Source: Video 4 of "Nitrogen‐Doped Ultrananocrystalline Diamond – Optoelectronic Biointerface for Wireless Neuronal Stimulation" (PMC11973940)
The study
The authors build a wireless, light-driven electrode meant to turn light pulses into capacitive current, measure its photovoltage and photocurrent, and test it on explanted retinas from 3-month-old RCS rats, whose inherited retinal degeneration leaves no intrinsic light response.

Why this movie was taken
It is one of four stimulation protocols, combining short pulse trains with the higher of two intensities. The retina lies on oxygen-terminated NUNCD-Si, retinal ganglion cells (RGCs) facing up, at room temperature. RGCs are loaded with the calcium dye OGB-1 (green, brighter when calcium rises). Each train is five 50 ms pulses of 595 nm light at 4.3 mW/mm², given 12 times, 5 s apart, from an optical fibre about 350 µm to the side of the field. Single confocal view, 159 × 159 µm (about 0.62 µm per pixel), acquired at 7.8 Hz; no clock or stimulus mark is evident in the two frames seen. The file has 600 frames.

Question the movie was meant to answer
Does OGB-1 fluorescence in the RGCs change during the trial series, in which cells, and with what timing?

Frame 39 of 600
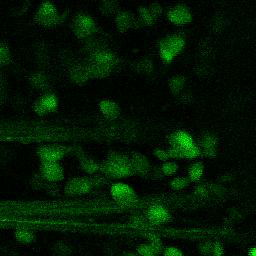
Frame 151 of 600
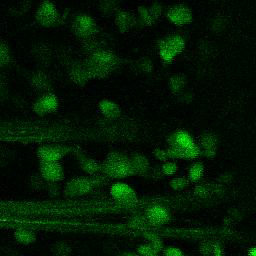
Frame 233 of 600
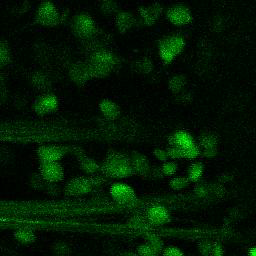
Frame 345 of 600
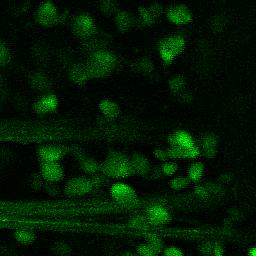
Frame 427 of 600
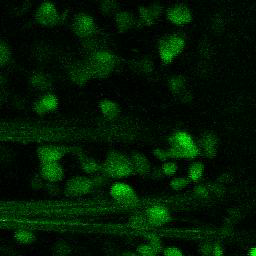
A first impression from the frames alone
Pulse trains seem to drive this cell more than an unbroken pulse with more light. Measured across the companion movies in the summary: bright trains leave about 20% a second after onset, against about 9% for an unbroken bright pulse, although the trains deliver half the light time. Known: capacitive photocurrent flows mainly when light switches on or off. Inference: more pulse edges give more depolarizing events, which would be a functional signature of a capacitive rather than a heating or sustained mechanism. Protocol order and excitability drift are uncontrolled.

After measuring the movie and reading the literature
One blind-retina cell prefers flash trains
In one blind rat retina on a light-driven diamond electrode, one cell responds about three times more to five short flashes than to one flash with twice the light, and 2 of 52 measured cells respond only when a long flash ends, but extra on-off switches alone do not explain the first cell and no control for cause was filmed.

The tests that would settle cause cannot be run: no randomised order, no bright control without diamond, no single 50 ms pulse, one retina. What follows is therefore a measured difference with an untested mechanism.

The difference is real. The target, the example cell of Fig 7, carries 28% extra calcium signal one second after bright trains and 10% after the unbroken bright pulse; all 12 train trials exceed all 12 pulse trials. Leaked stimulus light acts as a clock, showing five 50 ms pulses against one of 500 ms at equal intensity, so the stronger response follows half the light. Fig 7b plots this; I found no comment on it in the text. At low intensity the advantage is absent (0/12 and 1/12 trials). Beyond the target it is modest: 12 of 52 ROIs significantly favour trains, one favours the pulse, and dark background drifts the same way.

The proposed cause, more switching edges, is partly supported. Pooling trials gives timing finer than a frame. Two of 52 ROIs rise when the long pulse ends (12/12 and 9/12 trials, never at light-on), against none of 208 sham tests; ten respond at light-on. In the train, the two off cells and the target begin at 60-70 ms, after the first pulse ended at 50 and while leak is off; two light-on cells begin at 10-20 ms. This fits drive by current transients and fits poorly with total light or heat. A caution: without leak subtraction only one of the two off cells keeps its step.

Three results oppose simple edge counting. The target's first short pulse (about 0.20) already beats the whole long pulse (0.14). In four other cells the first pulse about equals the long one, and later pulses add in only two. Off-step size does not predict train advantage. A state change between recordings therefore remains a serious contributor (p=0.07 during the identical first 50 ms), and residual photoreceptor vision is not excluded, because the bare-silicon control used only the dim pulse (its traces could not be displayed).

Separately, under a criterion like the paper's, leak subtraction cuts active ROIs from 27 to 8 and from 30 to 17 of 52; my ROIs are not theirs.

Biphasic photocapacitor drive with excitation after light-off is known in cultured neurons (PMC10097427), and burst advantage and OFF-like responses are known with photovoltaic arrays in RCS rats (PMC5816604). What may be new is narrow: light-on and light-off locked cells side by side on one diamond film.

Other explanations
1. Excitability or protocol-order drift, a substantial contributor in the target: about 40%. For: first-pulse mismatch; during the identical first 50 ms the target gives 0.064 (V2, n=6) and 0.009 (V4, n=4), p=0.07; order not stated. Against: large from V4 trial 1; resting brightness 85-90 counts in all four movies; the other four cells give similar first responses.

2. Residual photoreceptor ON/OFF vision: about 15%. For: on and off cells resemble visual types; untested with blockers or bright bare silicon. Against: 3-month RCS retina; 10-30 ms latencies at room temperature are short for phototransduction (established knowledge).

3. Heating: about 10%. Against: the long pulse deposits twice the light, and 2 ROIs are silent until it ends. The paper's bare-silicon control was a single 500 ms pulse at 1.1 mW/mm2, at which the target responds in 1/12 trials on diamond, so it does not decide.

4. Leak or its subtraction. Under 2% for the target's train advantage, which is measured after light-off. For the light-off cells, over-subtraction could manufacture an off step: without subtraction only 1 of the 2 survives. Against: corrected signals during light are near zero, not negative, and all three off-type rises in the train begin after pulse 1, with the leak off.

5. Dye saturation or a limited spike count. Not excluded; on and off levels in the target correlate positively (0.64).

Percentages are judgements and overlap, since causes can combine.

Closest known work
Nearest: PMC10097427 (opened): organic photocapacitors turn a light pulse into a biphasic capacitive pulse; the free membrane depolarizes when light goes off; after pulses ≤3 ms, excitatory currents develop after light-off. Same principle; cultured cells, opposite device polarity, no retina. *Left as new:* 2/52 ganglion-cell-layer ROIs locked to light-off beside 10/52 light-on ROIs on one diamond film.

- PMC11973940 (source, opened): plots the target's four traces; no edge analysis found.
- PMC5816604 (opened): RCS retina on photovoltaic arrays; bursts lower behavioural threshold against single pulses, and a prosthetic OFF response follows the last pulse. Network-mediated, ms pulses, other device.
- PMC10477844 (opened): capacitive spikes at light onset and offset; success falls with frequency.
- PMC11661670 (opened): firing probability falls from 1 to 25 Hz.
- PMC9407683 (opened): RGC desensitization at 20 Hz; opposite tendency to the target's growth.

Ten title/abstract searches in open PMC only; absence elsewhere is not shown.

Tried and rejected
- Leak as cause of the train advantage: rejected.
- Drift, duplicate frames, saturation: rejected.
- Unequal intensity or wrong dose: rejected.
- Sham light-off edges: 0/208 above t=4.
- Light-off step predicts train advantage: not found, -0.03.
- Pure summation of equal edges: rejected for the target.
- Either/or light-on and light-off events in the target: not supported.
- A field-wide train effect: weakened; 12/52 significant, 1/52 reversed, dark background also slightly up.
- My earlier statement that leak subtraction cannot create an off step: withdrawn; over-subtraction could, and 1 of 2 off cells depends on it.

